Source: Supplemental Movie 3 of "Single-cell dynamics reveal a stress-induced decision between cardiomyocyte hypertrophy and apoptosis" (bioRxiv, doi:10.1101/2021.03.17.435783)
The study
The authors culture heart muscle cells from 1–2 day-old rats, treat them with different drugs, image them live and track individual cells to measure growth and death in the same cell.

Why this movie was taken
It is the phenylephrine (PE, 50 µM) condition; PE is a catecholamine that activates α1-adrenergic receptors. Cells were serum-starved for 24 h before treatment. Left panel: Hoechst (blue, nuclei) and eGFP (green, from a lentivirus with a ubiquitous promoter, so not only in cardiomyocytes; it shows cell shape and reflects overall protein synthesis). Middle: automated cell outlines (white) from GFP, with nuclei in arbitrary colours and tracking numbers. Right: fluorescent Annexin V (yellow, marks apoptotic cells) and propidium iodide, PI (magenta, enters cells whose membrane has become permeable), with the cell outlines. Widefield, 10× objective, one image per hour for 48 h; no clock is printed. Scale bar 100 µm.

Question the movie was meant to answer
Over 48 h in PE, do the area, shape and GFP brightness of individual cells change, does this differ between cells, and which cells, if any, become labelled by Annexin V or PI?

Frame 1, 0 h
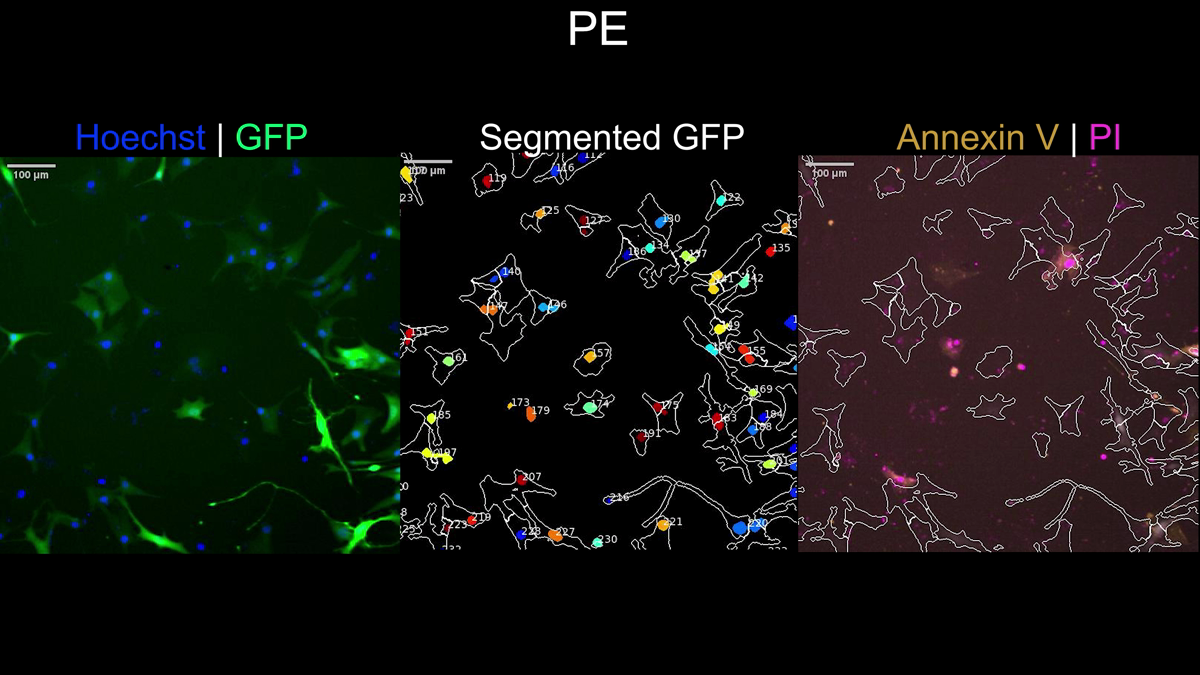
The system is a sparse culture of newborn rat heart cells, mainly cardiomyocytes, probably with some fibroblasts. Newborn cardiomyocytes soon largely stop dividing, so the heart grows mostly by enlarging the cells it has. In other work, PE activates Gq through α1-adrenergic receptors; phospholipase C then raises IP3 and diacylglycerol, and calcium, PKC and ERK signalling drive protein synthesis and sarcomere assembly. The experiment asks whether each cell responds this way, and whether any die.

After 24 h without serum, the cells should have little growth stimulus, so this frame is the baseline. They already differ: some are spread and star-shaped or polygonal, others are narrow spindles with long processes. GFP is faint in most and intense in a few, probably reflecting virus copy number and integration site as well as synthesis, so each cell is best compared with itself later. Several nuclei have little or no visible GFP around them, so the outlines miss some cells. Shape and the ubiquitous promoter cannot identify myocytes.

Annexin V and PI already mark scattered spots and a few clumps, one within a cell cluster and others outside any outline. These are probably cells and debris lost during isolation or starvation, before PE could act. Most outlined cells lack strong label.

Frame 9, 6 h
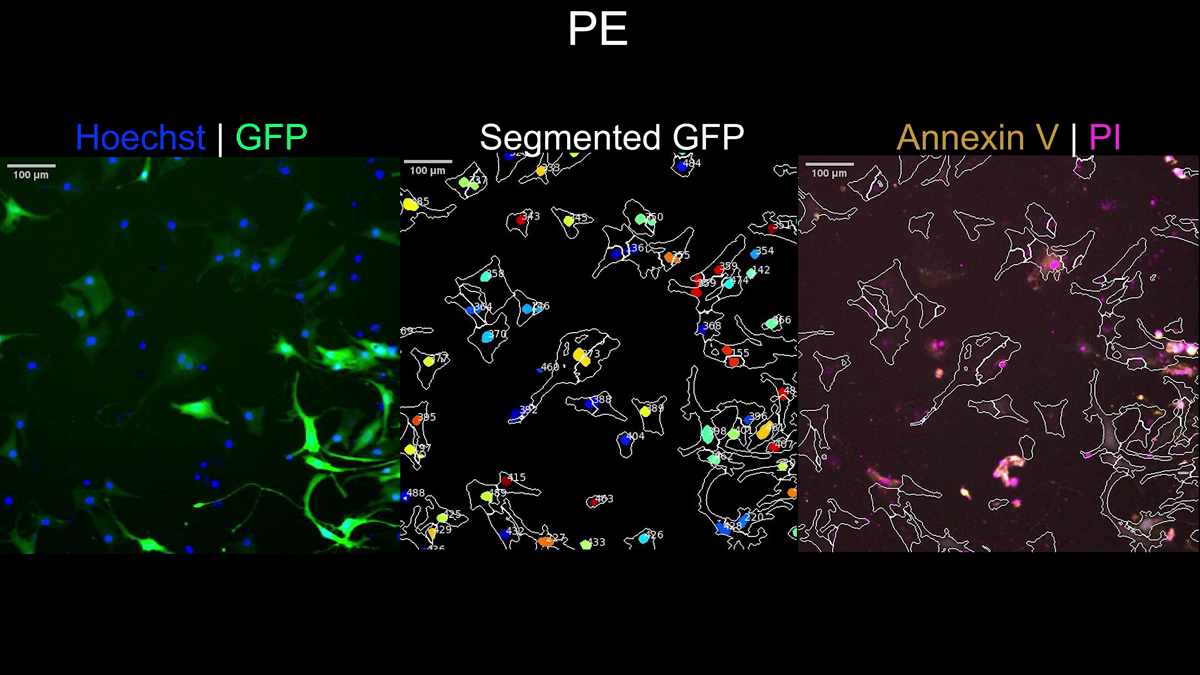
Early in PE, GFP is accumulating more in some cells than others, and shape changes are just as uneven. The isolated star-shaped cell in the open centre brightens, stretches into a spindle, then crawls roughly 50 µm between 2 and 6 h while its neighbours stay put. Such motility suggests a fibroblast, though shape cannot prove it. The brightest cells rearrange curved processes. The polygonal group of spread cells hardly changes, so no general enlargement is visible yet. Rising GFP fits increased protein synthesis, but ongoing viral expression could contribute without a PE-free comparison.

The binucleate-looking cell beside the motile one seems to gain area and a long arm, but its faint GFP is probably just crossing the outlining threshold; part may be real spreading.

A curved clump positive for Annexin V and PI, absent at baseline, is present by 2 h and then persists outside the outlines. It is probably dead material that settled there. Most outlined cells still lack strong death label.

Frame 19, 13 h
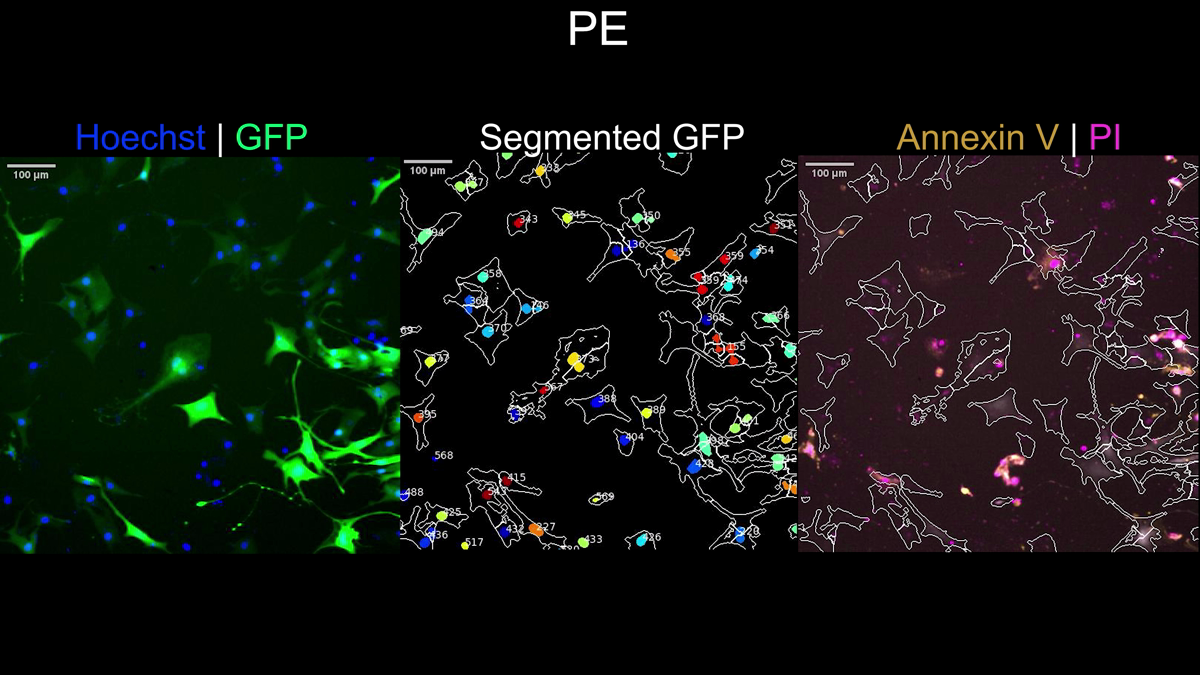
The response to PE is becoming more divergent: some cells spread and accumulate GFP while others barely change. The formerly motile cell stops crawling, broadens from a spindle at 7 h into a four-cornered shape by 10 h, its outline growing from about 2,400 µm² at 6 h to 3,300 µm², and then holds it as it brightens. The binucleate-looking cell also brightens throughout its body, so its gain is not just a threshold effect, although its faint arm is still outlined unreliably. Growth signalling could drive both, but spreading alone can enlarge area without adding mass. The polygonal group keeps its shape, though its lowest cell, 370, begins to brighten, as does cell 395 at the field edge. A bright crescent-shaped cell pulls in its curve and becomes compact between 7 and 9 h, so shape change is not always elongation.

One cell probably dies beside 395: cell 197 shrinks and fragments by 8 h, Annexin V builds up over it between 9 and 11 h, and PI joins clearly by 13 h, when its track is gone. That order fits apoptosis, in which phosphatidylserine is exposed before the membrane becomes permeable. The faint haze over the brightest cells follows their GFP, so it is probably spillover, not death.

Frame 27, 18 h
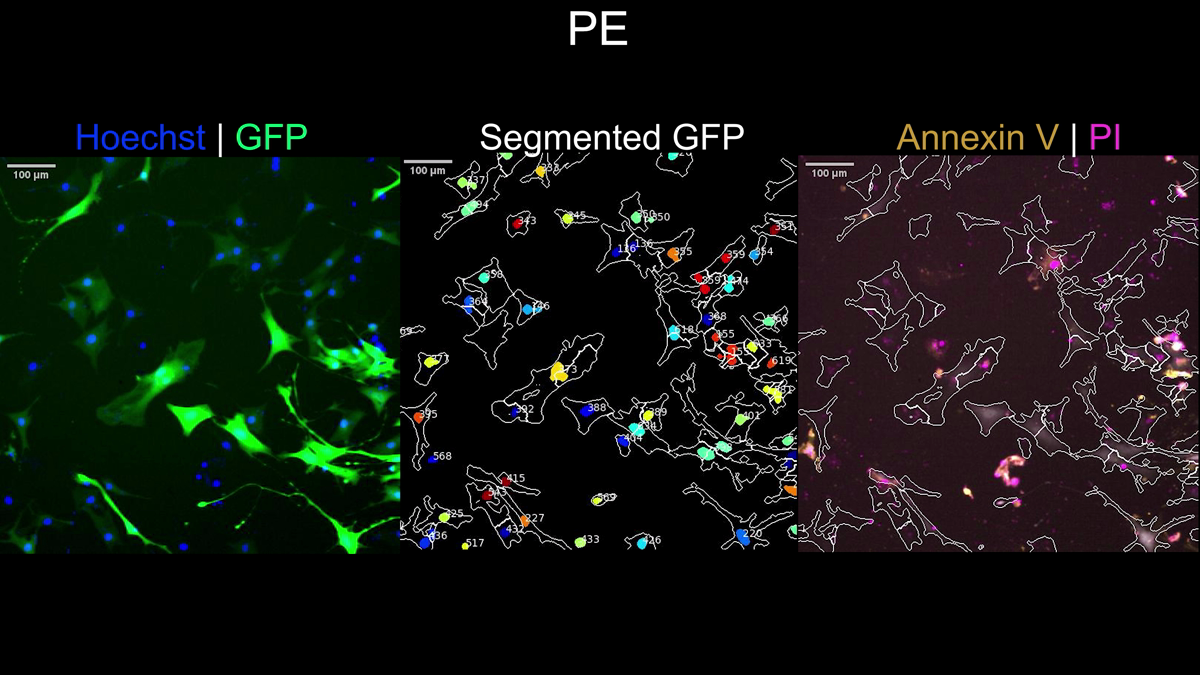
Migration now dominates the visible response, although growth is the intended readout. One very bright cell leaves the crowded cluster, pulls in its trailing process and crawls about 140 µm, mostly before 16 h with a further step at 17–18 h, until it reaches the formerly motile cell (388). Cell 494 goes from star to spindle and travels about 110 µm. Probably both turn over adhesions and pull by actomyosin, as fibroblasts do; identity and any link to PE remain uncertain. Cell 388 does not keep its four corners: by 17–18 h it is roughly triangular, with no clear gain in area.

The binucleate-looking cell widens its former arm into a broad, GFP-filled end, and its nuclei shift that way. The arm is therefore real, and the cell is polarising as well as spreading.

In the polygonal group, cell 370 briefly loses its outline without new Annexin V or PI. Its GFP has in fact risen to about 1.5 times baseline while its shape holds, so the lost outline is a segmentation lapse, not death or fading, and this stationary cell is accumulating GFP without visibly enlarging. No other outlined cell clearly becomes death-positive.

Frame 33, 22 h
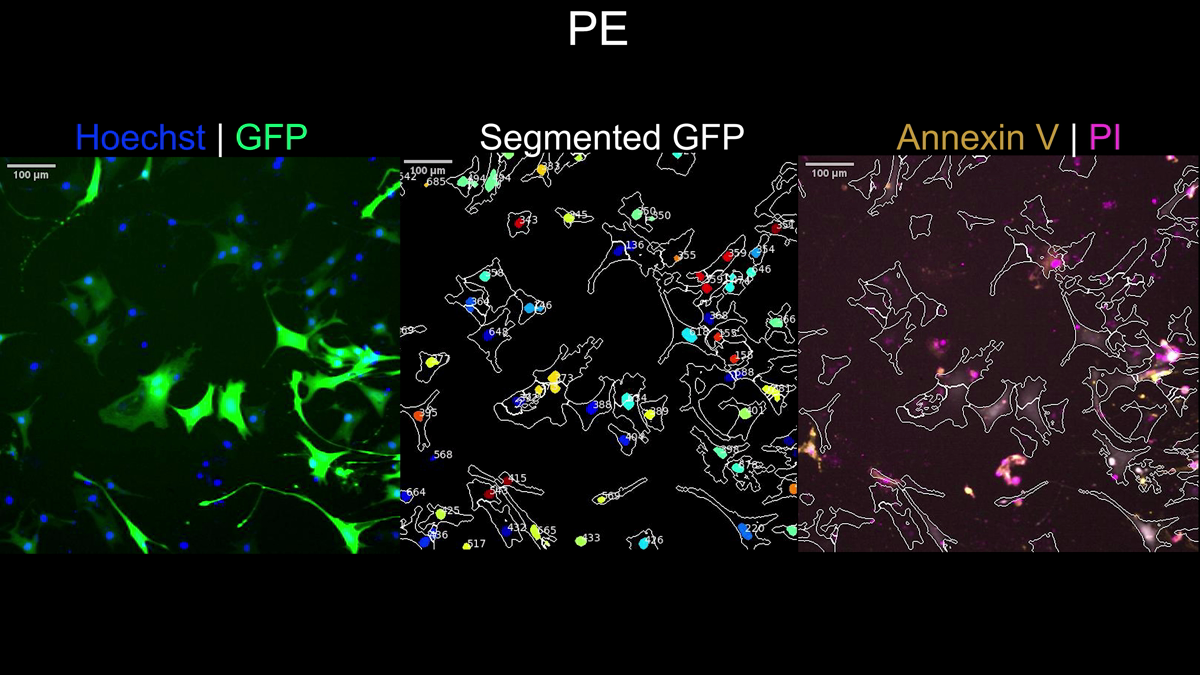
Bright cells keep remodelling, and at least one probably starts to die. In the crowded cluster, two overlapping cells separate by 20 h. One remains star-shaped, while the other pulls in, rounds into lobes by 21 h and breaks into GFP-filled beads by 22 h. New Annexin V/PI-bright spots appear in that area, so apoptosis is likely: caspases drive blebbing and phosphatidylserine exposure. GFP spillover may contribute, and one death cannot be pinned on PE.

The migrant beside cell 388 withdraws its tail and becomes a compact block by 21–22 h, consistent with rear adhesions releasing and actomyosin contracting. At the upper edge, another bright cell moves outward, leaving a thin, beaded tail.

The binucleate-looking cell pulls in the end opposite its former arm, leaving a ragged edge there, while the broad arm end stays spread and fills with GFP. Its total outline stays near 12,000 µm², so retraction at one end balances spreading at the other as the body shifts toward the arm. GFP brightens near its nuclei, which may partly reflect a thicker cell centre. The polygonal group hardly changes shape, but cell 370 now carries about 1.6 times its starting GFP.

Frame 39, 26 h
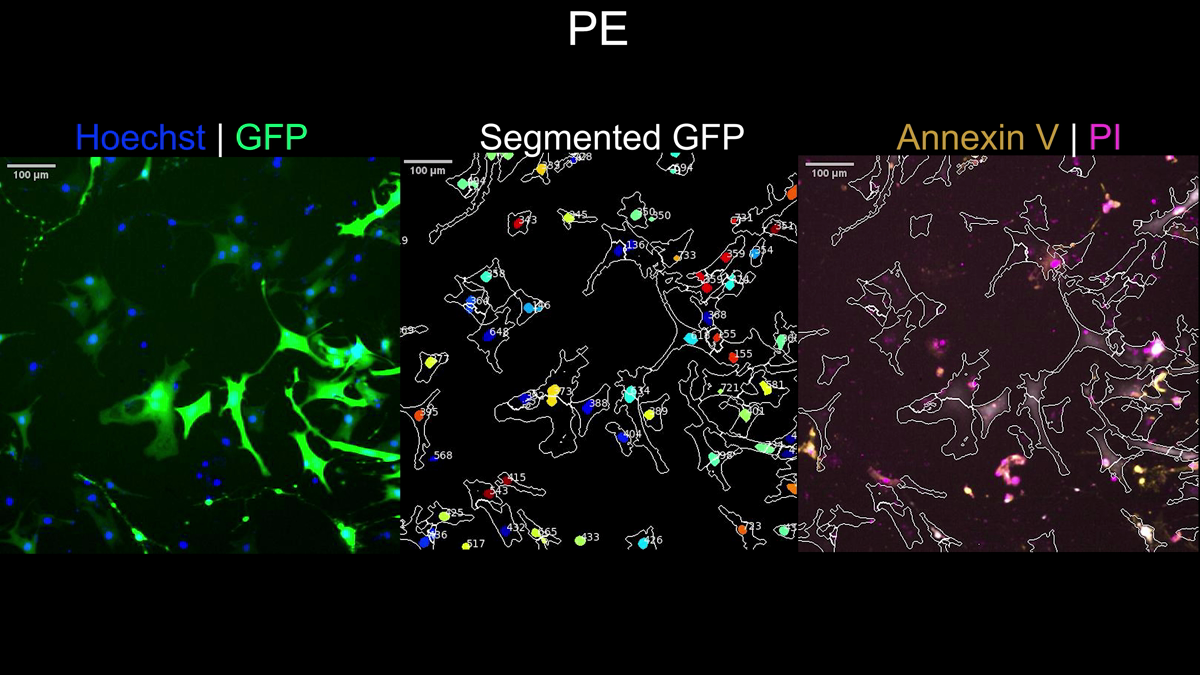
Two bright spindles near the lower edge begin to collapse within the same hour or so. Both hold long processes intact at 23 h; by 24 h each process has broken into GFP-filled beads and the cell body has contracted. Strong signal appears over one body in the Annexin V/PI view, and weaker signal over the other by 25 h. Caspase-driven cytoskeletal collapse fits, but beading can also follow retraction, and because both bodies still hold intense GFP, spillover could explain much of the signal.

The blebbed cell from 22 h loses most of its GFP by 23 h, yet Annexin V-positive blobs and a diffuse halo stay where it broke up. The remnants therefore remain attached, and GFP probably leaked through failing membranes or dispersed with the smallest fragments. Its star-shaped neighbour survives and narrows.

The migrant beside 388 repolarises: from 24 h it throws out a long process away from the cluster, pulls in its body and leaves beaded retraction fibres. By 26 h, its opposite end appears to meet an arm of the star-shaped cell above. The binucleate-looking cell spreads a new lobe after 24 h, and its outline edges up to about 13,000 µm². Cell 388 and the polygonal group keep their shapes, although 370 goes on brightening, so the response remains strongly cell-specific.

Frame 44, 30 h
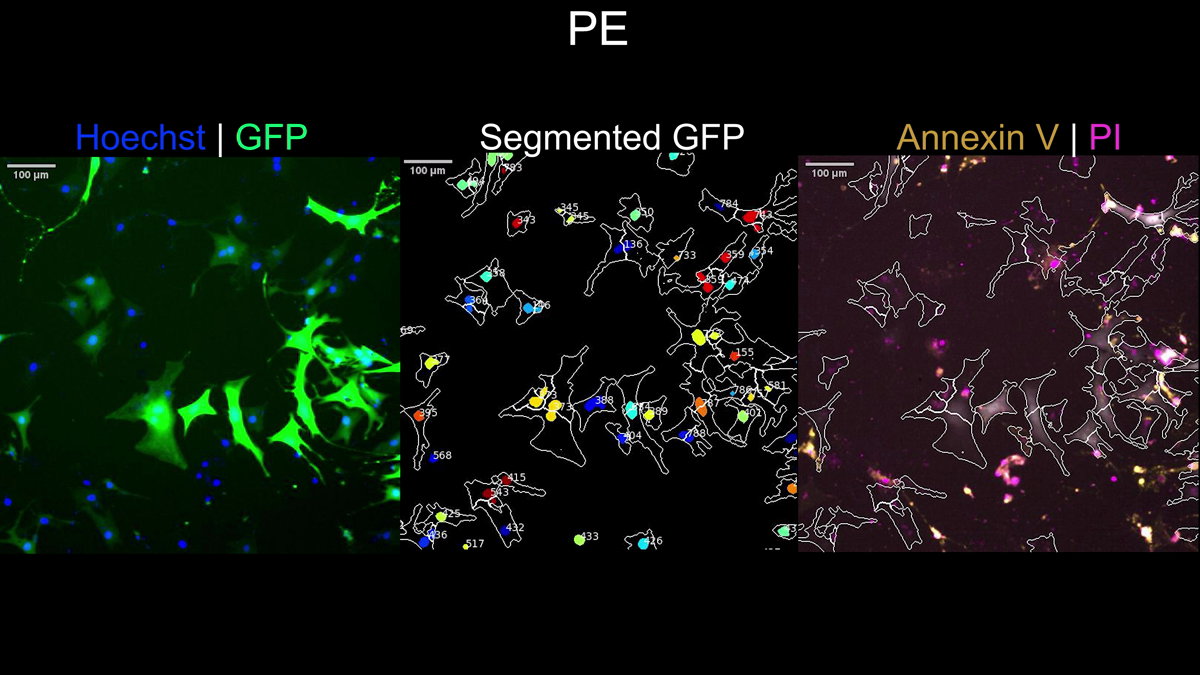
Migration still outpaces any steady growth. In the crowded cluster, a bright spindle draws its long trailing end forward by 28 h, then shifts its body into the arm already reaching toward the star-shaped cell. By 30 h it is a thick crescent meeting that cell, roughly 100 µm away. This probably reflects new adhesion at the front, rear release and actomyosin contraction. Its former neighbour then turns and sends out a new side lobe. The star-shaped cell loses its arm toward the migrant beside 388 and spreads a lobe on the opposite side, so that contact was transient.

Both beaded spindles near the lower edge lose nearly all their GFP by 27 h, while Annexin V/PI signal stays at each site. That signal can no longer be GFP spillover, so both cells have almost certainly died and their remnants stay attached. Sudden GFP loss fits membrane rupture: in other work, apoptotic cells lose cytosolic dextrans once their membranes admit DNA dyes (PMC8720079).

The binucleate-looking cell withdraws a side arm and becomes more triangular, without clear net enlargement in this interval. Cell 388 barely changes. Death-positive spots overlap the bright cell at the upper edge, but it remains spread, so spillover or adjacent debris is likelier than death.

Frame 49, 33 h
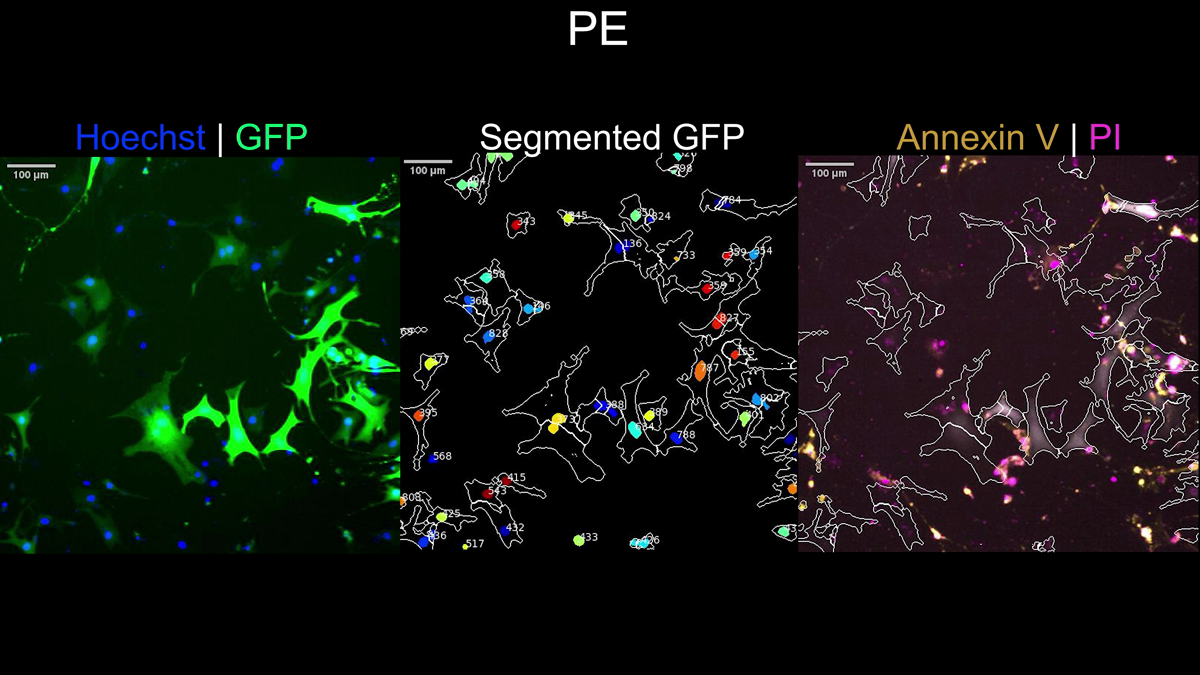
Shape turnover continues among the bright cells, while dim cells begin to die. The migrant beside 388 withdraws its long lower process and broadens at that end, while cell 788 gathers in its trailing tails and reaches it by 33 h. The upper star-shaped cell shifts away from the crescent's far end and, after 32 h, stretches into a long fork, probably through protrusion and rear contraction. Its track number changes too, so a new number need not mean a new cell.

Cell 404, a dim outlined cell between 388 and the migrant, gains Annexin V at 31–32 h, then PI, and loses its outline by 33 h. Apoptosis is likely. Cell 388, stable until now, bends into an arch around these remains with its own GFP intact. Near track 359, a dim spread cell breaks into GFP-filled beads by 32 h, with only faint label by 33 h; early apoptosis fits best. Cell 426 at the lower edge also becomes Annexin V/PI-positive around 33–34 h.

In the polygonal group, cell 370 regains an outline as 828. Its GFP is about twice baseline, so its outline gaps come from segmentation. The binucleate-looking cell thins a lower arm yet reaches about 15,000 µm², roughly a third more than at 7–13 h, so net spreading underlies its shifting lobes.

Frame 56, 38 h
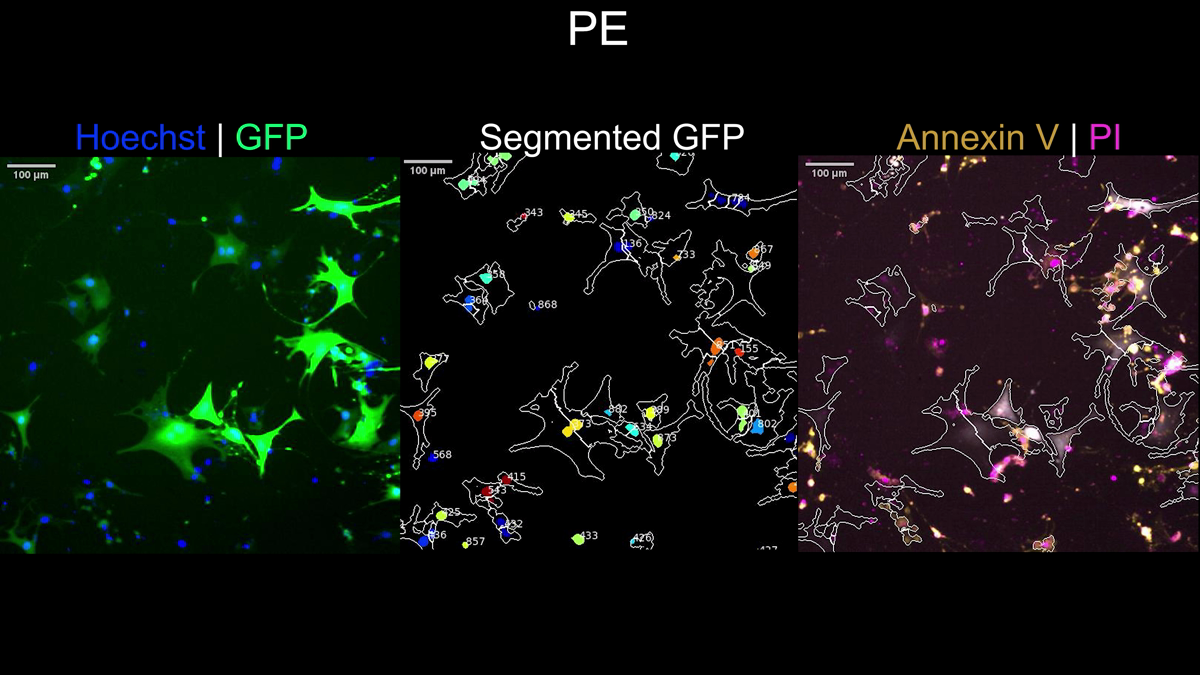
Cell death now rises alongside migration, chiefly among dim cells. Near 359, the remaining dim cell fragments by 36 h with new Annexin V label, which strengthens the case for death there. Cells 343 and 146, the latter beside the polygonal group, shrink and gain Annexin V by 37 h, then some PI. Cell 432, low in the field, breaks up at 36 h and becomes Annexin V-positive by 37–38 h. In each, shrinkage and fragmentation come with phosphatidylserine exposure, as apoptosis predicts. Cell 370 keeps its GFP without clear new label.

The migrant beside 388 narrows from 36 h, then within about an hour rounds up amid a web of GFP-filled beads as strong signal appears over it in the Annexin V/PI view. Early apoptosis is possible, but so is sudden loss of adhesion: the signal is equally strong in both dyes and coincides with a thick, very bright GFP body, as spillover would.

The crescent withdraws its long lower end and becomes a fan with spiky edges, while the star-shaped cell spreads a lobe over the fragments near 359. Whether it engulfs them cannot be told. Cell 388 straightens into a triangle, intact despite losing its number. The binucleate-looking cell spreads arms again and holds about 15,000 µm²; saturated GFP near its nuclei hides whether mass is being added.

